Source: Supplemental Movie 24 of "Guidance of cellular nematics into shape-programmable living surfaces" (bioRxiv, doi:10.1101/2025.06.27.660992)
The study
The authors grow NIH-3T3 mouse fibroblasts on flat fibronectin micropatterns with thin non-adhesive lines that set the direction in which the elongated cells align. This places topological defects (points where the alignment is locally lost) at chosen positions. They measure cell forces, simulate contractile sheets, and release the cell layers from the substrate.

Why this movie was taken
It shows one pattern, an isolated cell layer designed to hold six topological defects, treated with collagenase to digest the extracellular matrix and free it from the substrate. It is a single-panel phase-contrast time-lapse in greyscale, with no fluorescent marker. The printed clock runs from 0 to 13 min; the related figure counts time from the start of collagenase treatment. There are 80 frames, so about 10 s apart if evenly spaced. Scale bar 250 µm. Blebbistatin, which lowers contractility, was used in other detachment experiments; whether it was used here is not stated in the text available.

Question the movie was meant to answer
What happens, if anything, to the outline and form of a six-defect cell layer during collagenase treatment, and when?

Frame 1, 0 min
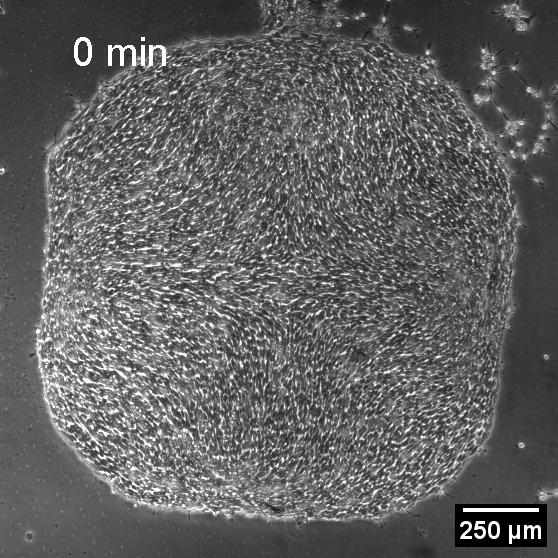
The system is a sheet of NIH-3T3 fibroblasts, roughly 1.6 mm across and packed to confluence, so that each spindle-shaped cell takes its direction from its neighbours and from the pattern beneath. In such cells, actomyosin stress fibres generally run along the long axis and pull mostly in that direction. Integrins pass this pull to fibronectin, while cell-cell contacts and cell-made matrix pass it across the sheet. The alignment map is therefore probably also a map of contractile stress, with defects where stress directions conflict. While anchored, the substrate balances the tension. Collagenase should weaken matrix links and let the sheet reveal its stored stress, by shrinking, curling or buckling, though it could also loosen ties between cells.

At clock 0 the layer looks spread: its rounded-square outline is smooth, with no fold. Its cell alignment carries all six defects. Two −1/2 defects sit about 0.26 mm apart at the centre, with a side-to-side band of cells between them, and one +1/2 defect lies near the middle of each side. At the four corners between them, cells run nearly parallel to the margin. A strand of cells still joins the upper edge, and may act as a local tether if the sheet lets go.

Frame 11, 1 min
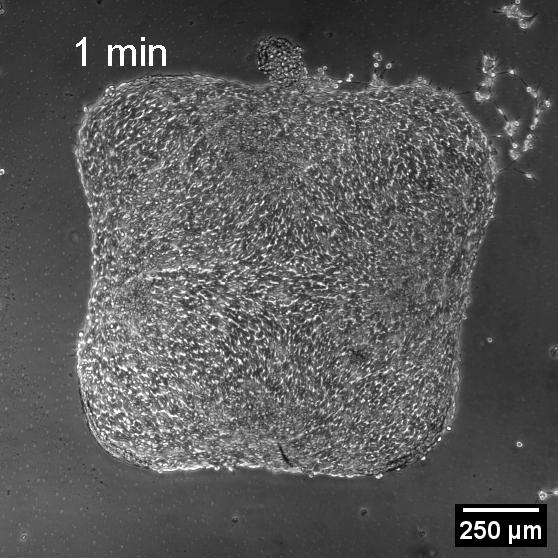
The fibroblast sheet is letting go of its substrate and contracting as one coherent tissue. In under two minutes it shrinks from roughly 1.6 to 1.3 mm tall, with no tears, so cell-cell contacts and remaining matrix still carry tension. Scattered cells nearby stay put, suggesting that collective pull, not enzyme alone, peels the layer off. The upper strand comes free at its far end and balls up, so it did not act as a lasting tether.

Shrinkage follows the cells: the sheet shortens by about 20% along their long axes and hardly at all across them, as in detached NIH-3T3 sheets on striped substrates, where contraction along the cells is also larger [PMC13274700]. The mid-sides, toward which the central cells point, draw in by nearly 20% while the corners lag, giving a four-lobed outline. The streaks fade into fine-grained patches at the four mid-side +1/2 defects, where area falls by about 25% against 10% around the central −1/2 defects, so cells probably crowd or tilt there. Actomyosin shortening along the cells is the likely cause, though nothing here reports myosin. Late in the interval, a dark double contour at the lower corners suggests the rim is lifting or curling.

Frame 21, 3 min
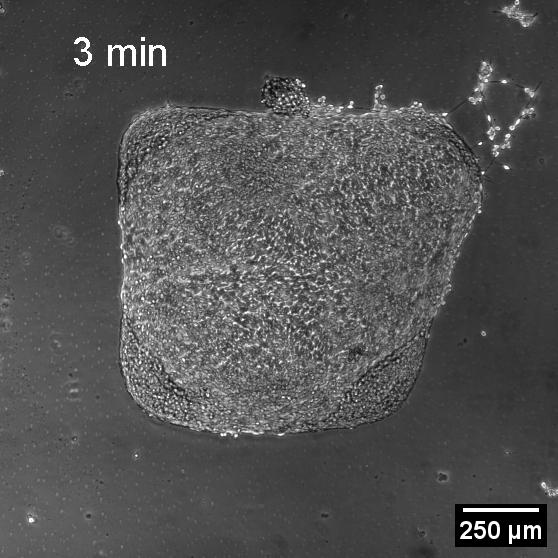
The freed fibroblast sheet is now bending out of plane as well as contracting. Its height falls from about 1.3 to 1.1 mm, and part of this loss is folding, although the tissue at the centre also loses nearly a fifth of its area. The lower corners turn over first, followed by the upper-left and then, more narrowly, the upper-right. Each becomes a flap bounded by a dark crease, with cells that look rounded and cobblestone-like. Phase contrast cannot say whether the flaps go over or under, but in the authors' two-defect layer with labelled nuclei the rim leaves the substrate plane while the centre stays on it, so upward is likelier. As the corners fold in, the mid-side notches flatten and the four-lobed outline is lost.

The alignment itself may drive the bend. Corner cells lie along the margin, so their shortening would make the rim too short for the tissue inside it and force it out of plane. Detached NIH-3T3 sheets with patterned alignment bend this way, even in both directions within one sheet [PMC13274700]. Unequal tension between the two faces, or the softness of a free corner, could add to it. The upper-right corner lags, perhaps tethered by thin cell strands. The scattered cells there, which stayed put while the sheet first contracted, are now being drawn toward it. Elongated cells persist centrally, and no tear appears.

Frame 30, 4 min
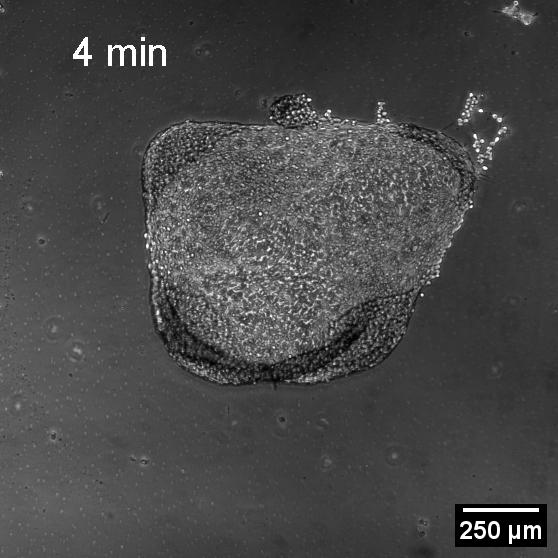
The freed fibroblast sheet is going from separate corner flaps to a continuous folded rim along its lower side. There the two flaps widen toward each other and meet at the mid-edge, forming one dark crescent, so this side now bends as a unit. Height falls from about 1.1 to 0.87 mm but width only from 1.2 to 1.1 mm. The tissue at the centre shortens by about 8–9% in both directions, against a height loss of about a fifth, so much of this loss is probably rim turning over rather than uniform shortening. The crescent's darkening suggests steeper or doubled tissue, perhaps the start of a cup, though phase contrast cannot give height.

The upper-left flap broadens, while the upper-right curls only narrowly and moves least, as if some hold remains there. Its neighbouring cells round up, lose most of their connecting processes and are drawn closer, so that tether is probably weakening. No tear opens, so the cells stay linked. Continued curling fits a rim still shortening faster than the centre, but a tension difference across the sheet's thickness would look the same here.

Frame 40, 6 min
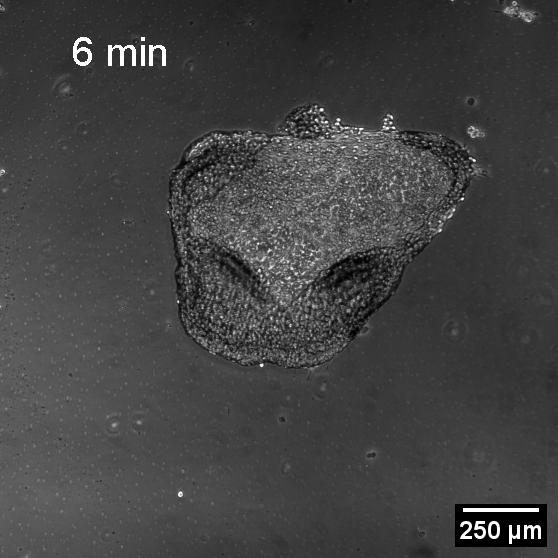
The freed fibroblast sheet is now folding over or under itself more than shrinking. Its height falls only from about 0.87 to 0.78 mm, while the lower folds advance far inward, mostly in the first half of the interval, then slow. Their inner borders separate from the single crescent into two lobes that meet in a V at the midline. The lobes extend from the two lower corners, each with a deep dark crease, suggesting two pockets rather than a simple cup. The V lies along the band of cells that ran toward the lower +1/2 defect, so the pockets form between defects. The authors' simulated six-defect disc, which has no corners, also raises lobes with dips between them, so the alignment pattern can explain pockets without corner geometry, though it does not exclude a part for it.

The left rim joins the upper-left and lower folds into a continuous border. The satellite cells are reeled into the upper-right corner and merge with it by about 5 min, showing that their links still carry tension, yet its tip barely moves, probably because of residual attachment. No tear appears, so cohesion outlasts anchorage despite collagenase.

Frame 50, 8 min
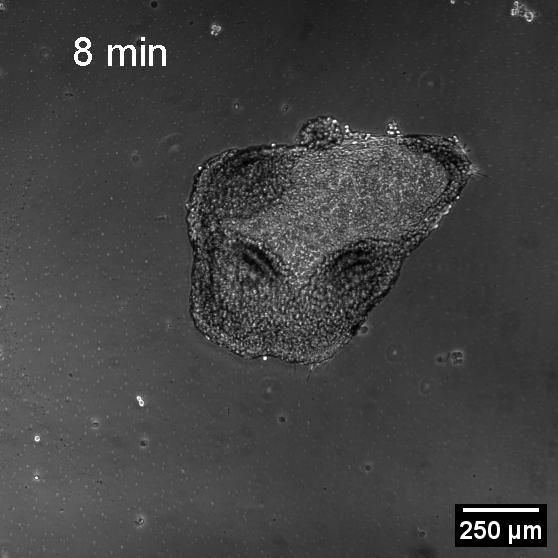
The freed fibroblast sheet keeps rolling inward, now mostly from its left side and more slowly. Width falls from about 1.0 to 0.93 mm while height hardly changes (0.78 to 0.76 mm). The left margin moves steadily toward the upper-right tip, which stays put and bears fine, fibre-like strands. These look like stretched cell processes or residual adhesions, supporting the idea that one corner is still held and that tension pulls the tissue toward it.

The upper-left flap deepens into a broad dark lobe, the left rim thickens, and the lower lobes creep inward, shortening the central wedge between them. Three corners now form lobes; the upper-right keeps only a narrow rim, probably because attachment resists curling. Similar fine strands at the lower margin, where the edge barely moves, may mark another hold.

The loose clump on the upper edge compacts into a rounder ball, so its cells still adhere and contract together. Continued folding without tearing probably reflects persistent actomyosin tension, though passive relaxation could contribute.

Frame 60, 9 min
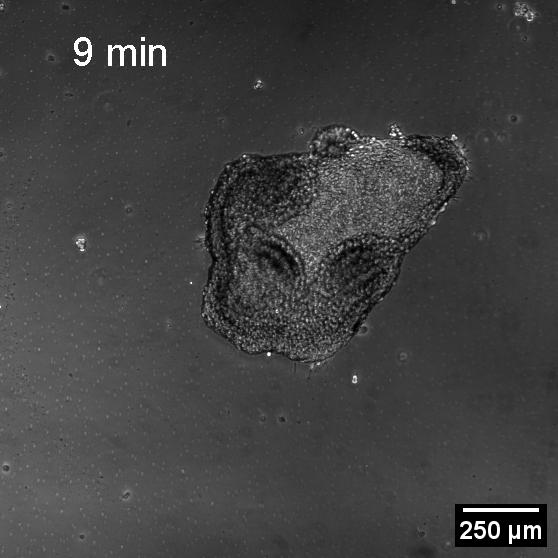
The freed fibroblast sheet keeps rolling in from its left side, and its last pointed corner now appears to let go. Width falls from about 0.93 to 0.88 mm while height stays near 0.76 mm. The left margin moves steadily inward, and its upper-left and lower-left lobes close the tongue of flat tissue between them until they nearly touch. The lower-left lobe also advances toward the midline, narrowing the central wedge, while the lower-right one hardly moves. The exposed flat layer is now mainly a band leading to the upper-right.

Late in the interval, that corner loses its sharp tip and most of its fine strands, rounds off and draws back by roughly 20 µm. This suggests that a residual adhesion failed under tension, probably helped by collagenase, and supports the earlier tether idea. Strands remain at the lower margin, whose edge barely moves, and others now show at the left margin, so some hold may persist. The lobes touch without tearing, but whether they adhere is not visible.

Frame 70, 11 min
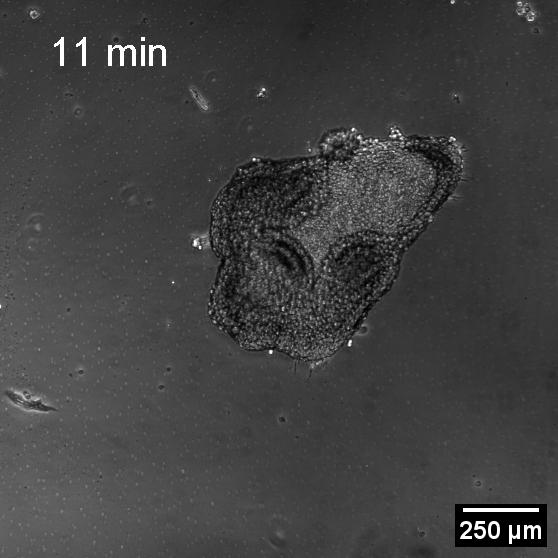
The freed fibroblast sheet keeps folding slowly, and its last corner is now curling more fully. Width falls from about 0.88 to 0.84 mm while height hardly changes. The upper-right tip draws back about 20 µm and its narrow rim thickens inward, supporting the idea that attachment had been restraining the curl; fine strands there suggest some links remain.

On the left, the notch between the two lobes deepens as they move inward and cover more of the flat layer. The lower-left lobe nearly closes the wedge beside the almost stationary lower-right one. With no tear visible, cohesion still outlasts anchorage, and actomyosin tension probably persists.

A separate cell clump crosses nearly 400 µm to the left margin's strands, far more than the margin itself moves. It starts at about 12 µm/s and slows within about 20 s to roughly 3 µm/s. A second clump nearing the lower margin slows at about the same time, no link spans the gap at first, and unattached spindle-shaped cells drift in nearby. Moving fluid is therefore likelier than a contracting strand, and the clump says little about the sheet's own pull.

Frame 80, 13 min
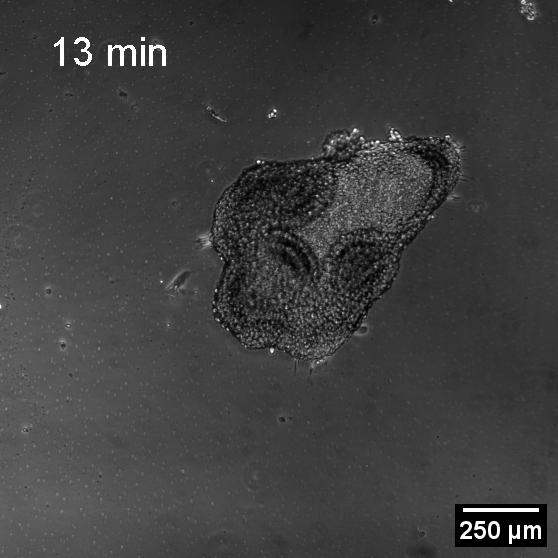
The freed fibroblast sheet is close to a mechanical standstill, keeping its folded form and creeping only slowly. Width falls from about 0.84 to 0.83 mm while height holds near 0.77 mm. The left margin and its lobes move roughly 15 µm inward, and the upper-left fold covers a little more of the flat band. The lower-right lobe hardly moves, and the right-hand rim curls only slightly more. Contractile tension is probably now nearly balanced by resistance from stacked, bent tissue and by residual holds: fine strands persist at the left, lower and right margins, resembling retraction fibres.

The incoming clump vanishes at the left margin early on, probably passing over or under it, while the strands remain. Separate spindle-shaped cells also drift toward the sheet without visible links, at changing speeds, which again points to moving fluid rather than pull from the sheet.

With no visible tear, cohesion outlasts 13 min of collagenase. Most reshaping came in the first 6 min, and the sheet ends as a lobed, partly open fold rather than a closed shell.

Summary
Elongated fibroblasts probably pull along their length through actomyosin. Cell contacts and matrix share that tension across the sheet, and substrate adhesions balance it. At 0 min the layer is flat, about 1.6 mm across, and its alignment holds two central −1/2 defects and four +1/2 defects near the mid-sides. In under two minutes it detaches and contracts without tearing, to about 1.3 mm tall. It shortens by about 20% along the cells and hardly at all across them, so the mid-sides draw in ahead of the corners and the outline is briefly four-lobed. By 3 min the corners fold and bending joins in-plane contraction, plausibly because corner cells shorten along the margin and leave the rim too short to lie flat. By 4 min the lower folds join, and by 6 min two deep lobes meet in a V. From 6 to 13 min the left side rolls slowly inward, while the upper-right corner, seemingly still held, curls least. By 13 min the tissue is about 0.83 by 0.77 mm, a partly open, lobed fold that is barely moving. Cohesion outlasts anchorage throughout.

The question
The six-defect layer detaches, shrinks and folds into a lobed, partly open three-dimensional form. In-plane contraction dominates the first two minutes or so. Corner folds are clear at 3 min, the main lobes at 6 min, and change is slow by 9–13 min. The movie answers the outline and timing clearly, as the 0, 3, 6, 9 and 13 min frames show, but the form only partly: phase contrast gives no height or fold direction. In the authors' two-defect layer with labelled nuclei the rim lifts off the substrate plane, so upward folding is likely here too. The early outline follows the defects: the sides draw in at the four +1/2 sites. In the authors' four-defect layer they draw in at its three +1/2 sites instead, and much less in between. The later folds start at the corners between +1/2 sites, and the authors' simulated six-defect disc is also lobed. This supports the alignment pattern as a cause but does not prove it, and residual attachment probably adds the asymmetry. Blebbistatin use is unknown.

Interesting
1. Contraction precedes folding, and the early four-lobed outline disappears as the corners turn over. Alignment sets the direction of the first shrinkage, and its mismatch may then drive bending. I am confident of the order and of the directional shrinkage, less so of the link to bending. Detached NIH-3T3 sheets in other work contract more along the cells and bend to either side, which argues that unequal faces are not required; they also contract under actin and Rho-kinase drugs, so active myosin pull at release is not established [PMC13274700]. Confocal imaging of labelled nuclei and actin, with and without blebbistatin, would test both.

2. The upper-right corner curls least, and fine strands there and at the left and lower margins suggest late holds; the corner's tip slips back abruptly at about 9 min. Pinned points also stall peeling in other fibroblast sheets [PMC13274700]. The left strands lie on ground the sheet once covered, so they could be leftover adhesions or new ones. Residual anchorage may therefore shape the final fold; I am moderately confident. Imaging paxillin and cutting strands by laser would test it.

3. The strand at the upper edge comes free and balls up early, and satellite cells that first stay put are later reeled in, so cell links still carry load in collagenase. I am confident of cohesion but not of its molecular basis. Calcium chelation or N-cadherin blocking, compared with labelling the surviving fibronectin and collagen, would separate junctions from matrix.

